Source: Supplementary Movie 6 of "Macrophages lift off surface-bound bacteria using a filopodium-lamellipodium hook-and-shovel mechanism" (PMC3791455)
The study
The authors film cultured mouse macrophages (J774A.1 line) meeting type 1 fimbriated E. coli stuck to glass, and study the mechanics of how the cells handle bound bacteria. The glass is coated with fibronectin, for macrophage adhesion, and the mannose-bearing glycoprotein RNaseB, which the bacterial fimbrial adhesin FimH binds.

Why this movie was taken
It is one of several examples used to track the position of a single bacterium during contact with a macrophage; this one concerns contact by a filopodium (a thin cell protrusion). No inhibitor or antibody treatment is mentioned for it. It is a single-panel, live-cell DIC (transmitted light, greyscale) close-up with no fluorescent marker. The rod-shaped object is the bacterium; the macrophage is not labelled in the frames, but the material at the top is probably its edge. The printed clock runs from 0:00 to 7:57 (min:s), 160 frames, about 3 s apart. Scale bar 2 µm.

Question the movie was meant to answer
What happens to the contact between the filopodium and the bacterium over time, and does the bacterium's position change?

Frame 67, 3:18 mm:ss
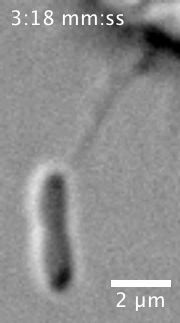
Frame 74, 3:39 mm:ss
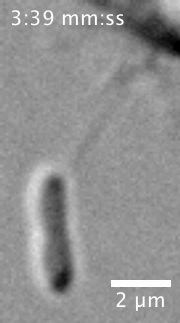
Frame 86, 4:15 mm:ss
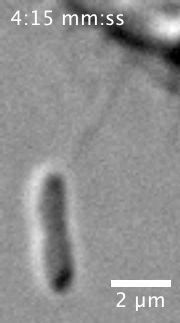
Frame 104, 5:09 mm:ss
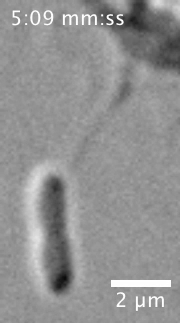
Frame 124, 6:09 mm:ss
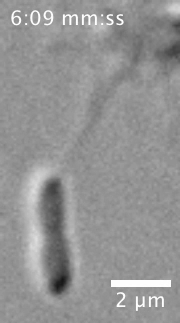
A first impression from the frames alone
Discrete swellings or kinks travel repeatedly toward the cell along a filopodium whose far end stays beside the bacterium. Seen: a compact density midway on the shaft near 4:24-4:30 moves about 1.6 µm toward the root by 4:48 (about 3.5 µm/min), while the outer shaft still ends near the pole. Similar inward shifts occur near 1:51-2:00 and 3:24-3:39 at about 4 µm/min. Known: filopodial actin flows rearward, and twisting actin shafts can form travelling buckles. Inference: if these report core flow, tip assembly must roughly balance it, or the core must slip past the bound tip. Either way the bacterium feels little of the flow, which could explain why a long contact does not displace it. They could also be membrane packets, folds of a slack shaft, or cargo. The event is recurrent and not anticipated by the background.

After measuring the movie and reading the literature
Thickenings move cellward along one bacterium-bound filopodium
In one filmed macrophage protrusion touching a stuck bacterium, dark thickenings or bends slid a micrometre or so toward the cell at about 3-4 µm per minute in three of five suspected episodes (one of them faint), while the bacterium hardly moved.

What cannot be settled comes first. There is no actin or membrane label, no drug, no force measurement and no usable unbound filopodium in these files, so the cause of the movement is untested, and everything below concerns one filopodium.

That macrophage filopodium touches the pole of a glass-bound E. coli for nearly seven minutes, then lets go. The first reader saw swellings slide toward the cell along it. Of five named episodes, three hold: two strong, one faint.

In the clearest, from about 4:21, a dark spot moves from 1.7 to about 3.3 µm from the bacterium at 2.8 µm/min, with a stall. In the second, 3:18-3:42, the speed is 4.2 µm/min. The third, near 1:51, is faint, at 3.8. The episode at 1:03-1:24 has crossing ridges and no secure slope; the one from 5:00 is largely a kink near the root. In all three that hold, the outer shaft remains visible above its after-release level. The bacterium stays within 0.1 µm.

The direction is cellward. Trackers started throughout the bound period run fast inward in 13-23% of starts and fast outward in 1-7%; reversing time flips this at two of three starting positions. Three results count against a wider claim. Without the two strong events, the kymograph bias cannot be told from zero. Within 1.5 µm of the bacterium intensity shows no significant direction, so origin at the tip is not shown. The two strong events differ in speed, and no rhythm was shown.

My best guess, about even odds, is rearward flow of the actin core carrying a thickening or buckle. The speeds, 46-70 nm/s, lie between published centripetal speeds in bead-pulled filopodia (31 nm/s) and after formin inhibition (84 nm/s). Filopodia held at the tip are known to flow, twist and buckle, and this one curls into a hook after release. A fold in a slack shaft, or carried membrane, could look similar. The idea that slippage spares the bacterium is untested; the paper's own reason, many bonds to glass against one weak filopodium, suffices.

The passages, supplement and Figure 2, which plots this movie, do not mention the moving densities. None of the five other movies shows them clearly: Movie 3 is coarse, Movie 4 obscured, Movie 1 unexamined.

Verdict: real but modest; what is new beyond PMC6689027 is the setting alone.

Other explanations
(1) Fold or slack loop of a shaft whose root and cell edge move, seen as a dark spot because DIC contrast varies with shaft angle: about 25%. For: root kinks at 105-113 and 126-134 reorient as the edge moves. Against: in event 1 the density travels over 1 µm on mid-shaft while the edge stays roughly in place. (2) Membrane packet, vesicle or surface cargo carried rearward: about 15%. For: compact in frames 88-92. Against: it elongates into a bend; no discrete particle is seen. (3) Separate filopodium or ruffle sliding across the shaft: about 8% for events 1 and 2; likely for 22-28, possible at 70-73 where a side branch meets the shaft. (4) Focus flicker, drift or splice: under 2%; motion is directed, background stable, bacterium fixed.

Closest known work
Nearest: PMC6689027 (opened, passages): in HeLa filopodia bound to a trapped bead, myosin X patches move centripetally at 31±5 nm/s, at the velocity of photoactivated actin in that study, and at 84±22 nm/s after formin inhibition. Same: cellward movement in a tip-attached filopodium at similar speed. Different: labelled patches, HeLa with myosin X overexpression, imposed pulling. PMC8960877 (opened, passages): filopodial cores flow rearward, spin and form helical buckles and coils with the tip held; passages read do not measure cellward travel of buckles. PMC9068697 (opened, passages): kinks and waves in cofilin-rich filopodial bases of growth cones. PMC3791455 (opened): source. PMC2910478 (not opened). Left as new: only the setting, an unlabelled macrophage filopodium on a naturally bound bacterium, seen in one filopodium.

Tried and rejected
Common speed and repeat interval: rejected or unshown (2.8 v 4.2 µm/min; irregular spacing). Frames 22-28 and 101-114 as further examples: not supported. Recurrence beyond the two strong events by kymograph: not significant. Directed travel in the distal 1.5 µm by intensity: not significant. Automatic tracking of the freed tip lost it; hand points used. Frame-permutation z scores ignore autocorrelation, so block bootstrap and time-reversed tracking were added. Seeded-window slopes discarded as biased. Movie 3 as a repeat: no clear streaks.

